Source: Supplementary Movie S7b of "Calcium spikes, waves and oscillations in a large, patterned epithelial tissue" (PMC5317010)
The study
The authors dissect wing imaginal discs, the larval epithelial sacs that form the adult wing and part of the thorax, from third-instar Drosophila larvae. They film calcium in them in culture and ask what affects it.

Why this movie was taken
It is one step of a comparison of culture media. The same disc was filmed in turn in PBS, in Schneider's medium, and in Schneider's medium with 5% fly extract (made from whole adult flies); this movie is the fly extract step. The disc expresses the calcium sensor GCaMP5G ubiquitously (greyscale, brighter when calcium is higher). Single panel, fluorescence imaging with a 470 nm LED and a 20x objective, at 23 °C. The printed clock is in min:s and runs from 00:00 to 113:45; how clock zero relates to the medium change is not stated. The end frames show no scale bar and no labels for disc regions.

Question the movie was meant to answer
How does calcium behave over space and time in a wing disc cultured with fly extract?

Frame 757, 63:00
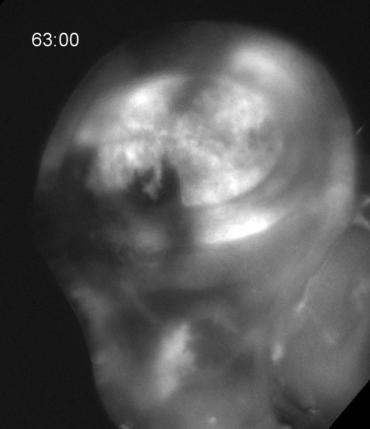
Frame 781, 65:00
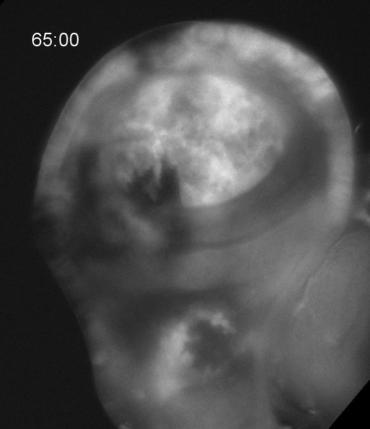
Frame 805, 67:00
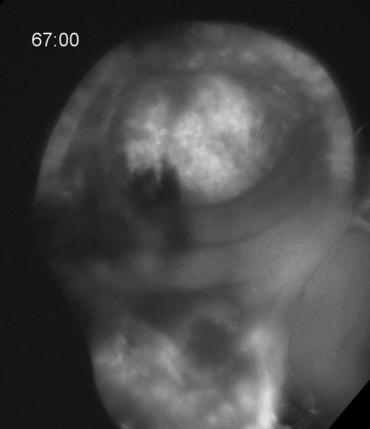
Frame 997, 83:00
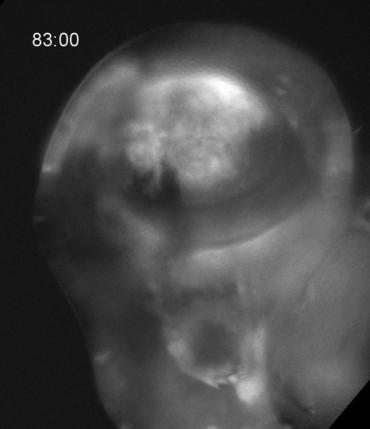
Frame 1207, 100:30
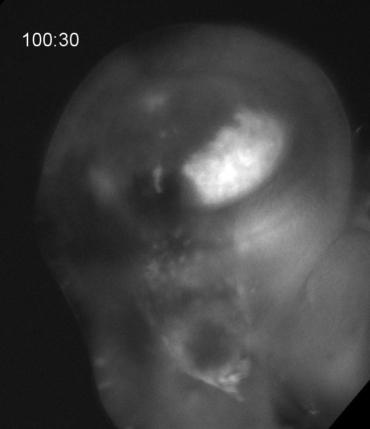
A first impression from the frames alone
Calcium territories repeatedly split or stop at the same transverse line, a candidate anterior-posterior compartment border. Frames: a dim ventral gap or notch appears at nearly the same place at 63:00, 65:00, 67:00, 94:15 and, more weakly, 107:15. At 87:45 two bright territories join only by a neck there. At 78:00 the signal has its far edge close to it, at 81:15 the far part is brighter than the rest up to a fairly straight edge, and at 100:45 the main front is still on one side with separate islands on the other. The line is crossed at 83:00, so it would delay rather than block. The dark patches can create the dorsal side of the neck but not the ventral notch. Inference: coupling or excitability may drop at a compartment border running across the dorsal-ventral line. The movie has no compartment marker.

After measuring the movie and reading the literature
Calcium gap is probably where two waves meet
The dark notch that seems to divide the fly wing disc's calcium signal is probably the last patch to light up where two separate waves meet: a second bright spot appears on the far side in 4 of 5 late waves, and 2 of 3 waves that came from one side crossed the place without a clear step, but no compartment marker was available to rule out a weak border.

No compartment marker exists in this movie, so the proposed anterior-posterior border cannot be tested directly. What can be tested is whether one fixed line delays the waves.

The splitting itself is real. Two bright lobes with a darker ventral gap appear in several cycles between 63 and 107 min. The disc does not drift, and the gap tissue itself becomes bright in several waves, so it is not simply dim or masked tissue. The dark patch, already present in the same disc without fly extract, helps to carve the dorsal side of the neck.

The likelier cause is two waves meeting. In 4 of 5 late waves a second bright spot appears on the far side before the lobes merge. In two of these four, islands lie away from the dark patch; in the other two the spot arises beside it and might be a front emerging from behind it. The fifth wave starts at one focus and leaves no late ridge. Movie S1 looks similar: paired foci give a neck in 2 of 4 waves, and one measured single-focus edge crosses mid-pouch without stopping. I put this explanation at about 75%.

Evidence on a fixed line is mixed but mostly negative. Of three waves that came from one side, two (76 and 113 min) cross without a clear step and one (81 min) has a step of 30-45 s. Slowness maps of different waves hardly agree, and at 94 min the dark minimum moves by more than 20 pixels within a single wave.

Several measurements go the other way. The late ridges of four waves have medians within about 9 pixels of each other, and at 94 min the left lobe's inner edge nearly stood still for 15-45 s. Foci that recur on the same two sides would also give a repeated meeting place, but I did not test that against chance. The stall and the 81 min step lie about 35 pixels apart. Tissue still recovering from the previous wave may contribute: recovery and next activation correlate weakly and positively in 3 of 4 waves.

The paper reports no line inside the pouch, but it maps recurring origins and draws two opposite origins converging in one disc. Waves halting where gap junctions are lost are known from inx2 clones; a published model has several initiator sites, and its references name older dye-coupling work that I did not read.

Limits: one disc, 15 s sampling, a raised baseline in the early waves, saturated peaks, and only three one-sided waves.

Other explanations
(a) Fixed drop in coupling at the A/P border: about 0.12. For: close ridge medians in 4 late waves, the 94 min stall, the 81 min step. Against: no clear step in 2 of 3 one-sided waves, weakly correlated slowness maps, 35 px between the stall and the step. Needs a marker and innexin perturbation; neither can be run here.
(b) Residual refractoriness: a possible contributor, about 0.2 as an added factor. Correlation of previous decay with next activation is 0.30, -0.08, 0.44 and 0.39 (94, 101, 106.5, 113 min): positive in 3 of 4 waves, weak, and absent in one strongly notched wave.
(c) Static masking, uneven sensor or thickness: about 0.08 for the ventral notch. The site reaches about 250 grey levels in several late waves. The dark patch, present in S7a without waves, does shape the dorsal side of the neck. Stable patches from variegated expression are acknowledged in the supplement.
(d) Movie artefact: about 0.02. No drift; the one gain jump is at frames 682-685, before these waves. Saturation at 94-101 min flattens the peaks.

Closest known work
PMC5317010 (opened; source), nearest: recurring and multiple origins and two converging waves in the pouch. Left as new: only the description of this notch and the activation maps of this disc.
PMC4980486 (opened, passages): slow wing disc waves stop at, or a few cells inside, inx2 mutant clones, so lost coupling can halt a wave; the passages found describe no compartment line.
PMC8601605 (opened, passages): model with scattered initiator cells and standby cells joined by gap junctions. Its references list Weir & Lo 1982 and 1985 on communication compartments and an A/P communication border in wing discs; these are the real precedents for the reader's idea, and I did not read them.
PMC8024891 (search abstract only): membrane potential differs across the A/P border.

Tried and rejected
Fixed line in slowness maps: not found in the median, though the same maps do show a sharp line in the single 94 min wave. Drift: none. Refractory memory: weak, positive in 3 of 4 waves, neither established nor excluded. Straight stopping edge in S1 suspected by eye at 12:20-13:20: rejected, it advances about 10 px per frame. Static dim tissue: rejected, the site becomes bright.

